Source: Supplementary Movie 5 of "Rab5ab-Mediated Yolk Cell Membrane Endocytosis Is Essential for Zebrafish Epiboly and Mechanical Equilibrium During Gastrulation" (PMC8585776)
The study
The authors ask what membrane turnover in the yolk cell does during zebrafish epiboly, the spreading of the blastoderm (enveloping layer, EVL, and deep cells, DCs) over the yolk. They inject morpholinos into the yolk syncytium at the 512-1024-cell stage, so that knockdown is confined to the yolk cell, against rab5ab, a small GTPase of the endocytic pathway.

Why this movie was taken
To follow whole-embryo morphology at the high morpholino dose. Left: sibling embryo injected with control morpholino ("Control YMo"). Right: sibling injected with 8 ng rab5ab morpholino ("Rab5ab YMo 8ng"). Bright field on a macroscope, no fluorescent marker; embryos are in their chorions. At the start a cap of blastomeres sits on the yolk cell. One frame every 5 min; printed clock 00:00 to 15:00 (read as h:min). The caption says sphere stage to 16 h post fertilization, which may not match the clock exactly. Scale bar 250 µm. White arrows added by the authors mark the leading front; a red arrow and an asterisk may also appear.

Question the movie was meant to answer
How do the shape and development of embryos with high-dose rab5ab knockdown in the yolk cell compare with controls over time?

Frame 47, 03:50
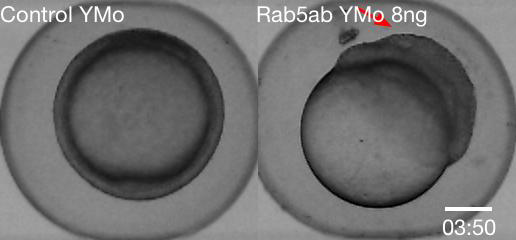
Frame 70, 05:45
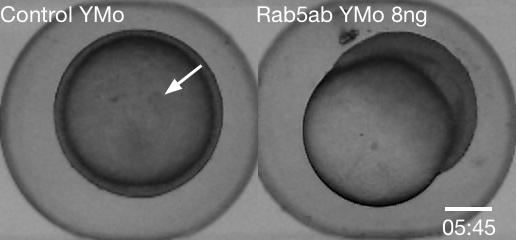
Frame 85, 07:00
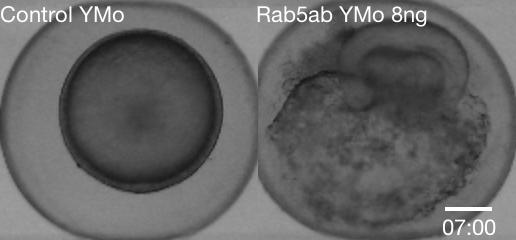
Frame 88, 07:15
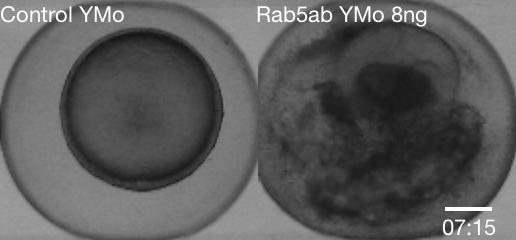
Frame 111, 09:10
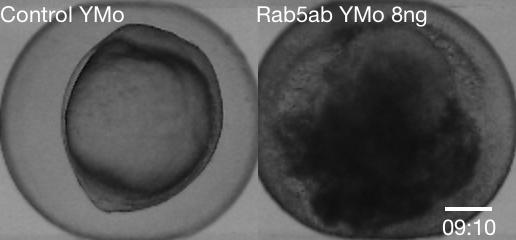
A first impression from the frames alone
Catastrophic constriction starts when the control finishes closing, although the Rab5ab margin is still on the animal side. Seen: the control's last clear centre disappears at about 05:50-06:00, and the Rab5ab furrow begins its rapid deepening from about 05:50. Inference: marginal contraction could follow developmental time rather than margin position, so a ring that would normally be closing a small vegetal opening contracts around a wide, uncovered yolk. This differs from the betty boop comparison in the notes, where constriction is described at 50% epiboly. One pair may coincide by chance, and a pinch is already visible from about 01:15, so slow fatigue of the yolk surface is a strong alternative.

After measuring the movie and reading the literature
Yolk burst matched sibling closure in one pair
One of two filmed high-dose fish embryos pinched and burst about when its healthy sibling finished enclosing its yolk, but the other burst almost two hours after closure on its movie's clock, so the match may well be chance.

Two limits come first. Only two high-dose embryos can be timed, and one matches sibling closure while the other does not. The tests that would decide, burst times across many siblings, a temperature shift and marginal myosin at high dose, are not in the paper's material.

Zebrafish embryos enclose the yolk by epiboly, closing last at the vegetal pole. The reader saw a high-dose rab5ab yolk morphant start to collapse as its control closed, and suggested that its margin contracts on developmental time.

The fast motion is real. Speed in the knockdown embryo exceeds its own earlier maximum from 05:50 and keeps rising, while the control is quiet. A rise from 05:35 is only within its earlier range. The shape change differs from the description. From 05:45 to 06:10 the margin shifts vegetally, from 52% to 67% of the silhouette, with little clear necking. By 06:15 it has reversed, and the neck falls to about two thirds of the vegetal width. Both steps exceed reading error, though tilt is untested for the first. The yolk breaks down by 07:00.

The control side is soft. Its centre darkens smoothly from about 05:05 to 06:15, without a step at 05:50-06:00, and the authors' arrow vanishes at 05:50. The match is therefore loose.

In Movie 9 the control meets vegetally at about 05:05-05:15, but the high-dose flow surge starts at 07:00-07:05. Stage matching there is not certain, and no furrow is seen. The medium-dose embryo of Movie 4 passes closure without collapse, which speaks to dose more than timing. At medium dose, the late mechanical pattern appears at 10:00 instead of 03:50, tracking margin progress, and marginal actin and myosin are weak. These count against a clock, but not at high dose.

I favour late mechanical failure not tied to sibling closure, at about 60%. This is inference. Against it stand the match in Movie 5 and the vegetal run, which passive fatigue does not predict. A clock and an equatorial trigger remain possible at about 15% each.

The paper reports arrest, constriction ahead of the margin and bursting at high dose (n=36), without relating burst time to closure. The clock idea is in print: the betty boop paper contrasts 20-30 min constriction at 50% epiboly with mtx2 morphants, which arrest yet constrict on the normal closure schedule. What is left as new is the kinetics of one embryo.

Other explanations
1. Ring contracts on developmental time whatever the margin position (about 15%). For: Movie 5 timing; constriction on the normal closure schedule is reported for mtx2 morphants. Against: Movie 9 lag; mtx2 constriction is gradual over ~3 h whereas fast motion to necking here takes about 25 min; weak actin, myosin and delayed E-YSL narrowing in rab5ab YMOs (Fig 3) and delayed stress pattern (Supp Fig 4), the latter at medium dose. A slow version is not excluded, since pinching is seen from about 01:15.
2. Position trigger near the equator, as in betty boop (about 15%). For: silhouette margin at 50-53% just before the run and 20-30 min kinetics; medium-dose mechanics follow margin position. Against: authors score 40%; the margin had sat at 50-52% from about 05:15 to 05:45; no calcium or actin data in this embryo.
3. Tilt or rotation creating the apparent run (about 5% as the whole account; share of the 05:50-06:10 motion untested). Against: limb notches move in opposite angular senses, and later necking and spilling are unmistakable.
4. Injection damage or another embryo-specific injury (about 5%, untested). Against: bursting reported in high-dose embryos (n=36), and no abnormality in mismatch or control morphants.
5. Exposure, focus or annotation: rejected.

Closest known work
PMC2652113 (opened), nearest: sets out both alternatives. bbp constricts within 20-30 min at 50% epiboly and bursts; mtx2 morphants arrest but constrict with the timing of normal blastopore closure, over ~3 h. Same idea as the reader's inference; gene, dose and speed differ. The primary mtx2 papers were not found, so this is second-hand.
PMC8585776 (opened, source): burst, arrest and constriction, no comparison of burst time with closure.
PMC12912265 (opened in part; Camsap2a upstream of Rab5ab): delayed epiboly, delayed weaker ring under less tension; returned passages do not describe bursting.
PMC4632309 (not opened): lead only.
Left as new: only the kinetics of one embryo (vegetal run, then reversal).

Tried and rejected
Automatic furrow depth failed on the left side, where debris and label cuts entered the hull; hand-read points were used with a ±4 px error test. Onset at 05:35 was dropped as secure: that speed is within the embryo's own earlier range. Control frame difference is contaminated by the arrow. Movie 9 panel differences are dominated by PIV arrows, so frames were also read by eye; its control after 05:10 is frozen.

